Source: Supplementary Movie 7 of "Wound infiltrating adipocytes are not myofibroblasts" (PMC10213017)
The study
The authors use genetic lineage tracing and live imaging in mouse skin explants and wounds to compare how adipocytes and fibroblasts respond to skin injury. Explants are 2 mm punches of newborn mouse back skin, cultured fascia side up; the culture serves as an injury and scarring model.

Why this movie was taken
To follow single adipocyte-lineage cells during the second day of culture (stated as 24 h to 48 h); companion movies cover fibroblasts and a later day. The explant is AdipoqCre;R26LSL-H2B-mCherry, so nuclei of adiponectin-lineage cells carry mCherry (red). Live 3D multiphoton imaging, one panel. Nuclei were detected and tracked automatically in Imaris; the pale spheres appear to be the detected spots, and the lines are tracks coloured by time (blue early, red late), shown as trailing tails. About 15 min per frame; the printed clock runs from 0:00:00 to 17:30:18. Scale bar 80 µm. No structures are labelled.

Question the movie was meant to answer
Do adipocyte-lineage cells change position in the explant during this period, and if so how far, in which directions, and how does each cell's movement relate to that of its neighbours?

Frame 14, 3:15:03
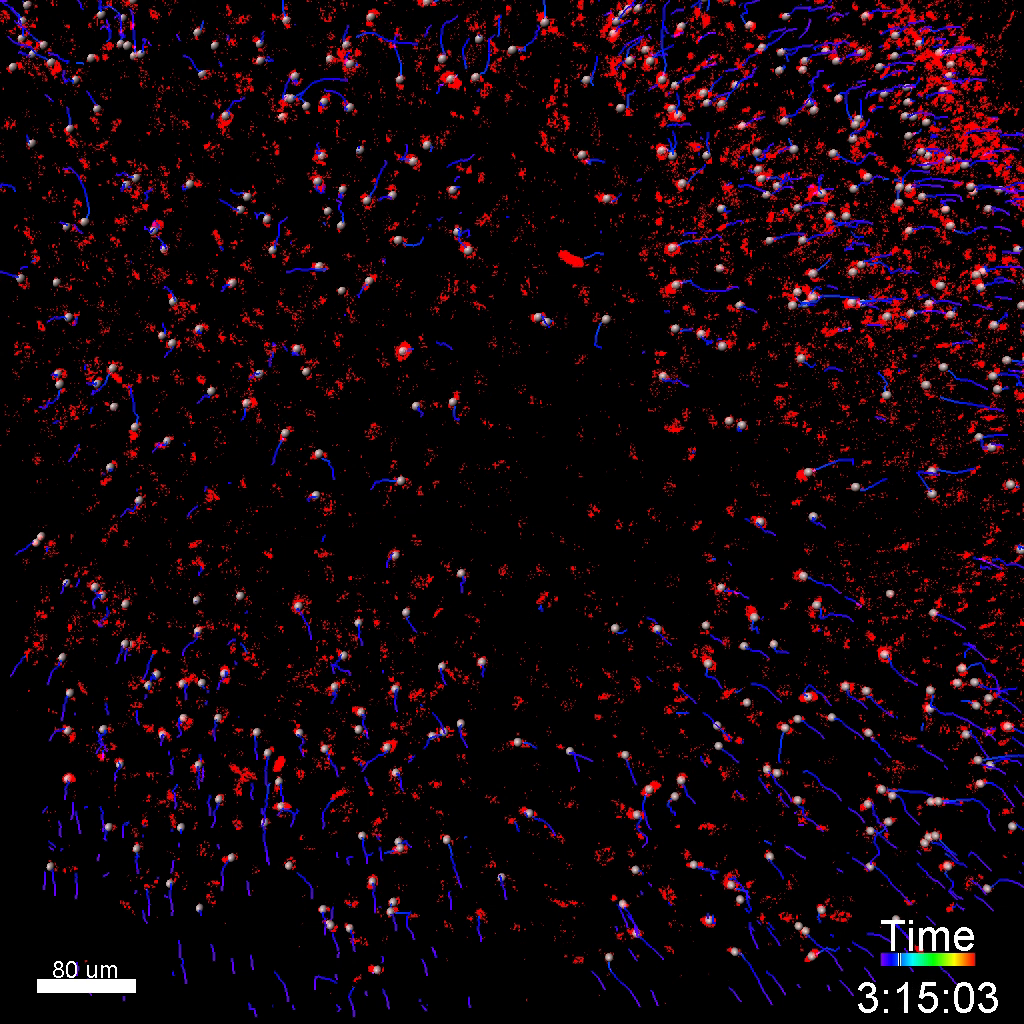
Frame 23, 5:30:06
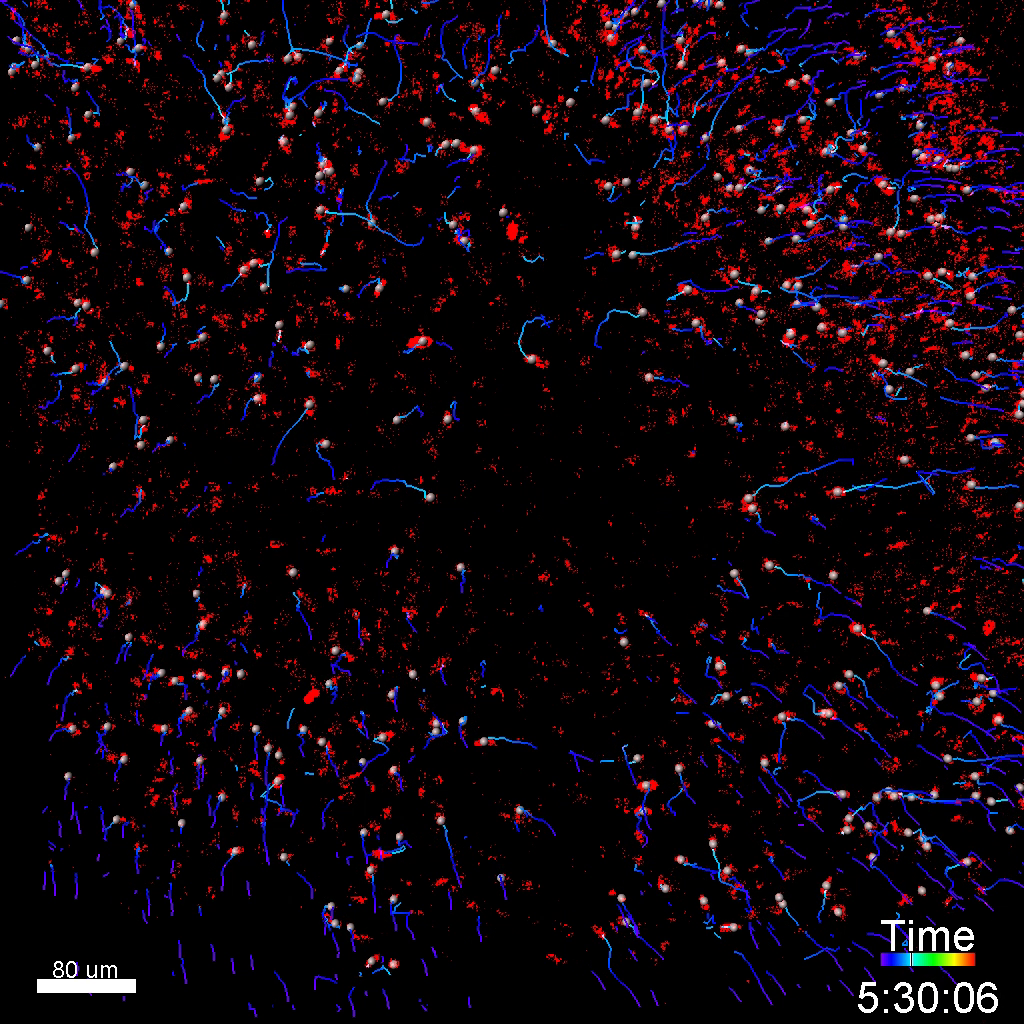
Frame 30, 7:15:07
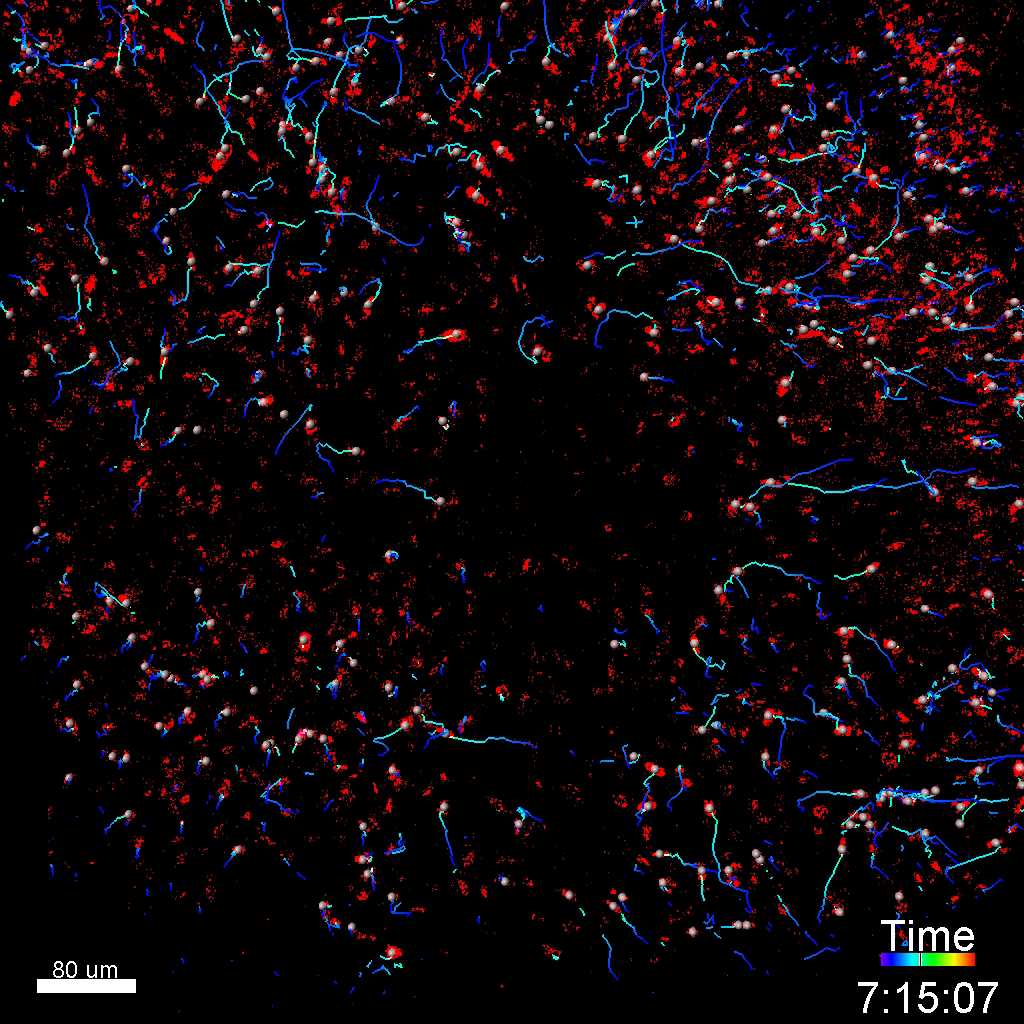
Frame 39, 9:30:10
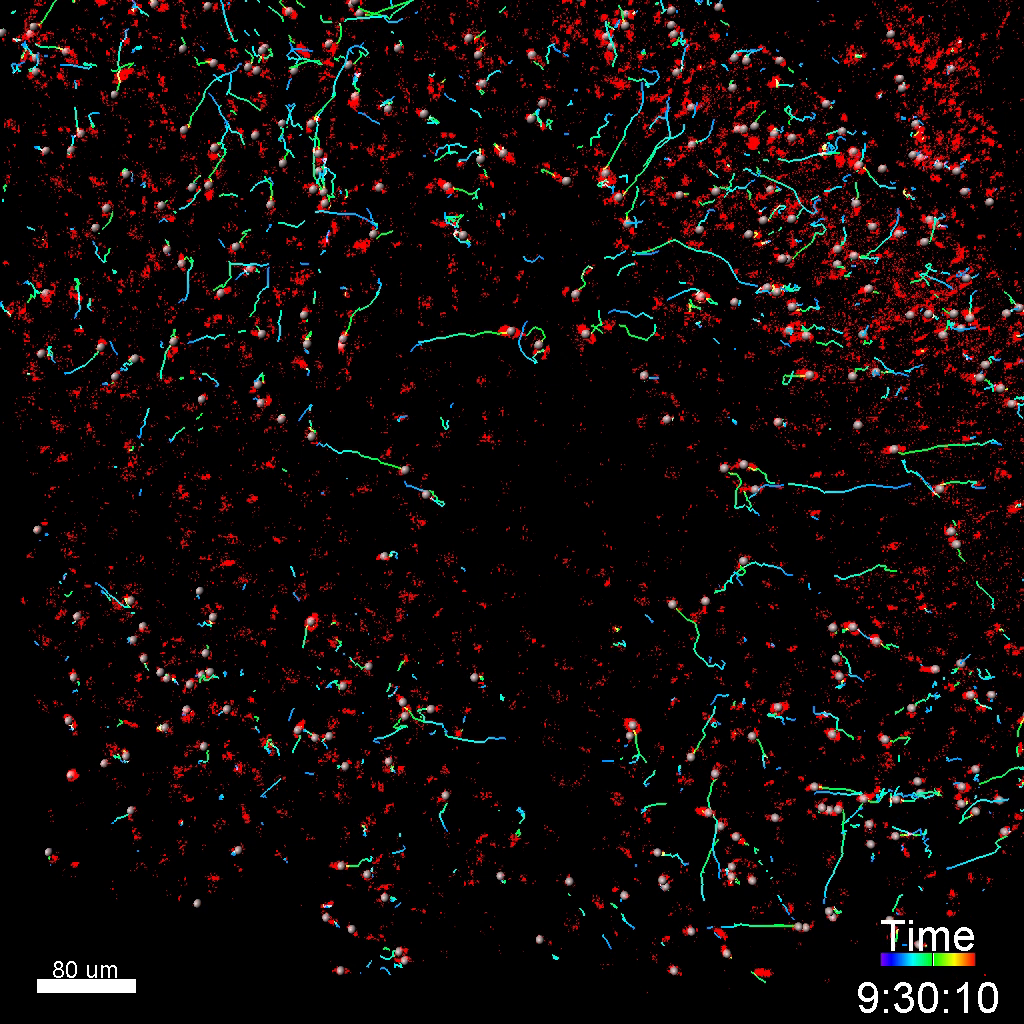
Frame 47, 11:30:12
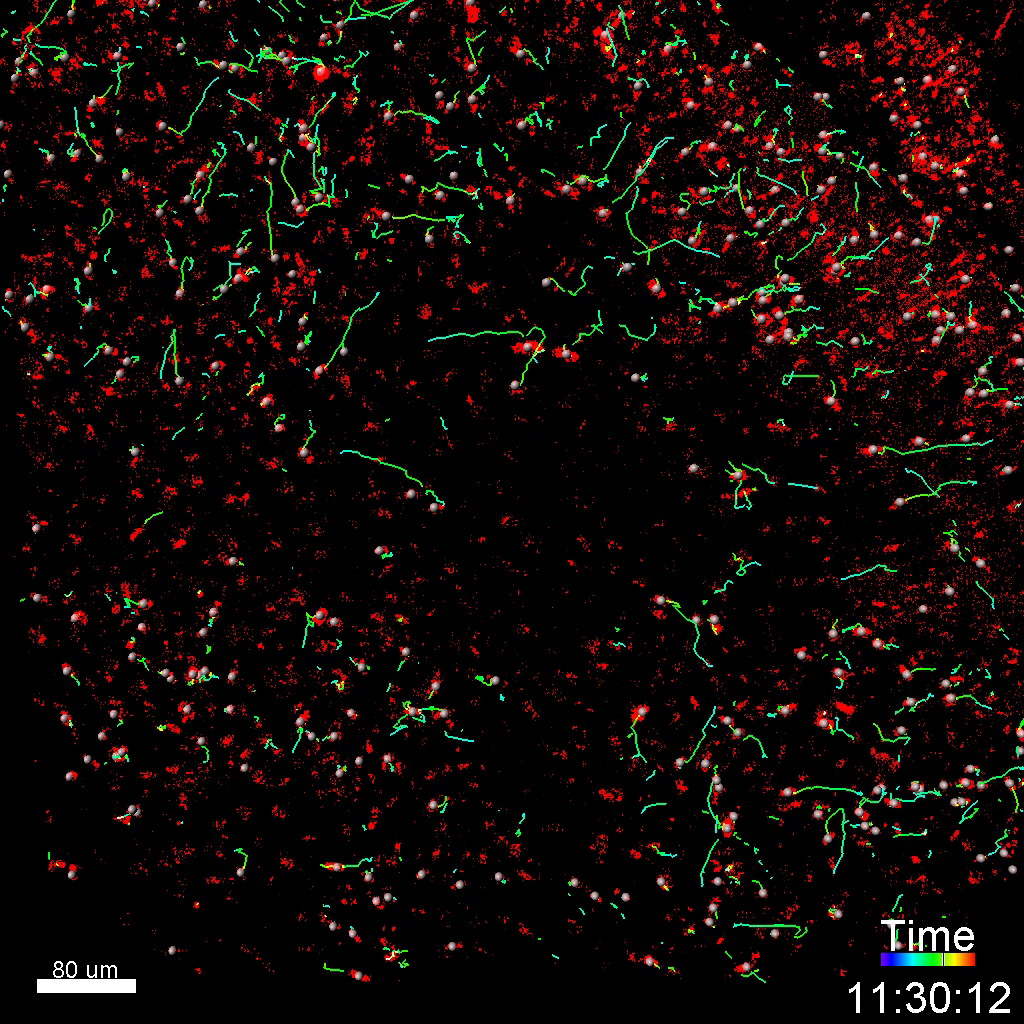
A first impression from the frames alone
Elongated, mostly untracked labelled nuclei glide faster than the tracked cells. Seen: bright elongated nuclei, usually without a spot, appear displaced along one line between frames while keeping their shape. They cover roughly 0.6 to more than 1 µm/min, against about 0.2-0.6 µm/min for tracked movers, and some head away from the sparse centre. Known: nuclei often lengthen in cells squeezing through matrix, and phagocytes can carry labelled material. Inference: the tracks may omit a distinct fast mode (fibre-guided cells, or nuclei inside phagocytes), so the published-style tracks would underestimate peak speed and heading diversity. Identity rests on matching across 15-min gaps.

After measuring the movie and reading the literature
Some nuclei lose their tracking marker while moving fast
In one movie of injured mouse skin, several fat-lineage nuclei that seemed to be a separate fast, unmarked group turned out to be marked cells that lose their tracking marker while they move in bursts of roughly 0.6-1 µm per minute.

Limits first. The tracking settings and the identity of the cells could not be tested, the evidence comes from one movie, and three other movies gave a weak negative.

After skin injury, cells of the adipocyte lineage become motile. A first reader saw bright, elongated nuclei without tracking spots that outran the tracked cells, and suggested a fast mode missing from the tracks.

The fast nuclei are there. Four were followed by hand. While unspotted they moved at about 0.6-1.25 µm/min, apart from one doubtful step of 2.0 (views). Tracked cells have a median of 0.12 and a 99th percentile of 0.58 µm/min.

Most are not a separate class. All four nuclei carried a spot before their burst, and three of four were seen to regain one. In an automated analysis, 49 of 61 fast links lacked a spot, against 35 of 222 slow ones. Links to the wrong frames suggest that 7-13 of the 49 could be chance. Of 15 chains with spotted and unspotted steps, 11 were faster while unspotted and 4 were not (p=0.012); some are pieces of one nucleus. Of 30 chains with a fast unspotted link, 20 also showed a spot and 10, all short, never did. A separate minority therefore remains possible. Nuclear elongation does not predict speed.

Why the spots vanish is inference. Displayed steps become rare beyond 8-10 µm per frame, while Movies 8-10 retain longer ones and show no loss of spots with speed beyond their chance links. Almost no nuclei are spotted in the first frames, while the field shifts, but this is confounded with time and the fastest blocks break the trend. A linking limit plus hiding of short tracks would explain these points; failed detection during bursts would explain many of them too. The Methods passages read give no such settings.

For the paper, the consequence is small. Movie 7's drawn tracks miss fast stretches. Fig. 3e includes values above this apparent limit and may rest on other tracks; the direction percentages are manual. The Supplementary Information legends hold no tracking data, and Fig. 2 shows shape changes rather than bursts. Of 61 fast links, 54% pointed to the centre and 15% away.

What remains is a possible case of intermittent movement in this lineage, seen in few cells. Tumour cells in collagen show similar speeds, 0.15 and 0.87 µm/min, with nuclear rounding. Imaging every 1-2 min, relinking the raw spots with a larger limit, and a macrophage marker would settle it.

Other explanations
1. Separate fast cell class missed by the tracker (first reader). For: 10 of 30 chains with a fast unspotted link never show a spot. Against: these are 2-5 frames long, and the hand-followed nuclei and 20 of 30 chains do show spots. About 10% as the main explanation; a minority cannot be excluded.
2. Nuclei or label inside phagocytes. Against: in the followed cases the object keeps a nucleus-like size and shape and then slows or stops. No macrophage marker, so untested. About 5%.
3. False matches across 15 min. For: wrong links are common enough to supply perhaps 7-13 of the 49 fast unspotted links. Against: they cannot supply all 49, and are mostly spotted. About 5% for the whole effect.
4. Spots not detected during bursts (dimming, motion in depth, blur), rather than detected but unlinked. For: 35 of 222 slow links also lack spots. Against: spotting does not depend on shape (58-65% in every aspect-ratio bin). Not separable from a distance limit in rendered frames. About 35% as the mechanism of loss.
5. Speed tied to nuclear elongation. Not supported: aspect ratio 2.15 slow, 2.08 fast, p=0.41; rho=0.03. In the strictest subset 1.85 versus 2.27, p=0.11, 6 fast links, too few.
6. Tissue drift. Real in the first hour; later bursts occur beside nuclei that stay still.

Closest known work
Nearest: PMC6627020 (Krause 2019; opened, passages). HT1080 tumour cells in 3D collagen move in jumps, 0.87 µm/min accelerated versus 0.15 otherwise. Same: slow-fast alternation and speed range. Different: tumour cells; nuclear rounding at peaks, of which I find no sign. Left as new: only the cell type and tissue.
PMC7648088 (Jiang 2020; opened, passages): same laboratory and explant; fibroblast swarms with varying speed and changes of direction every 1-2 h; collective and another lineage.
PMC8321081 (Yang 2020; opened, passages): tracking accuracy depends on imaging interval; general principle.
PMC6113741 (abstract only): fly fat body cells migrate to wounds by peristaltic motion.
PMC5647329 (abstract only): T cells in lung migrate intermittently.

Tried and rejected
- Speed rising with nuclear aspect ratio: no relation.
- First filter for large elongated unspotted blobs: 41 objects, too few.
- My earlier statement that chance links are few: wrong. They are common but mostly spotted; now budgeted.
- My earlier statement that all hand-followed nuclei regain a spot: only 3 of 4 were seen to.
- Spot steps above about 15 px: mostly mislinks without a track-line check.
- First blob test on other movies failed through too high a threshold; rerun. A check was a syntax error.
- Early drift as a clean test of a distance limit: confounded with time.

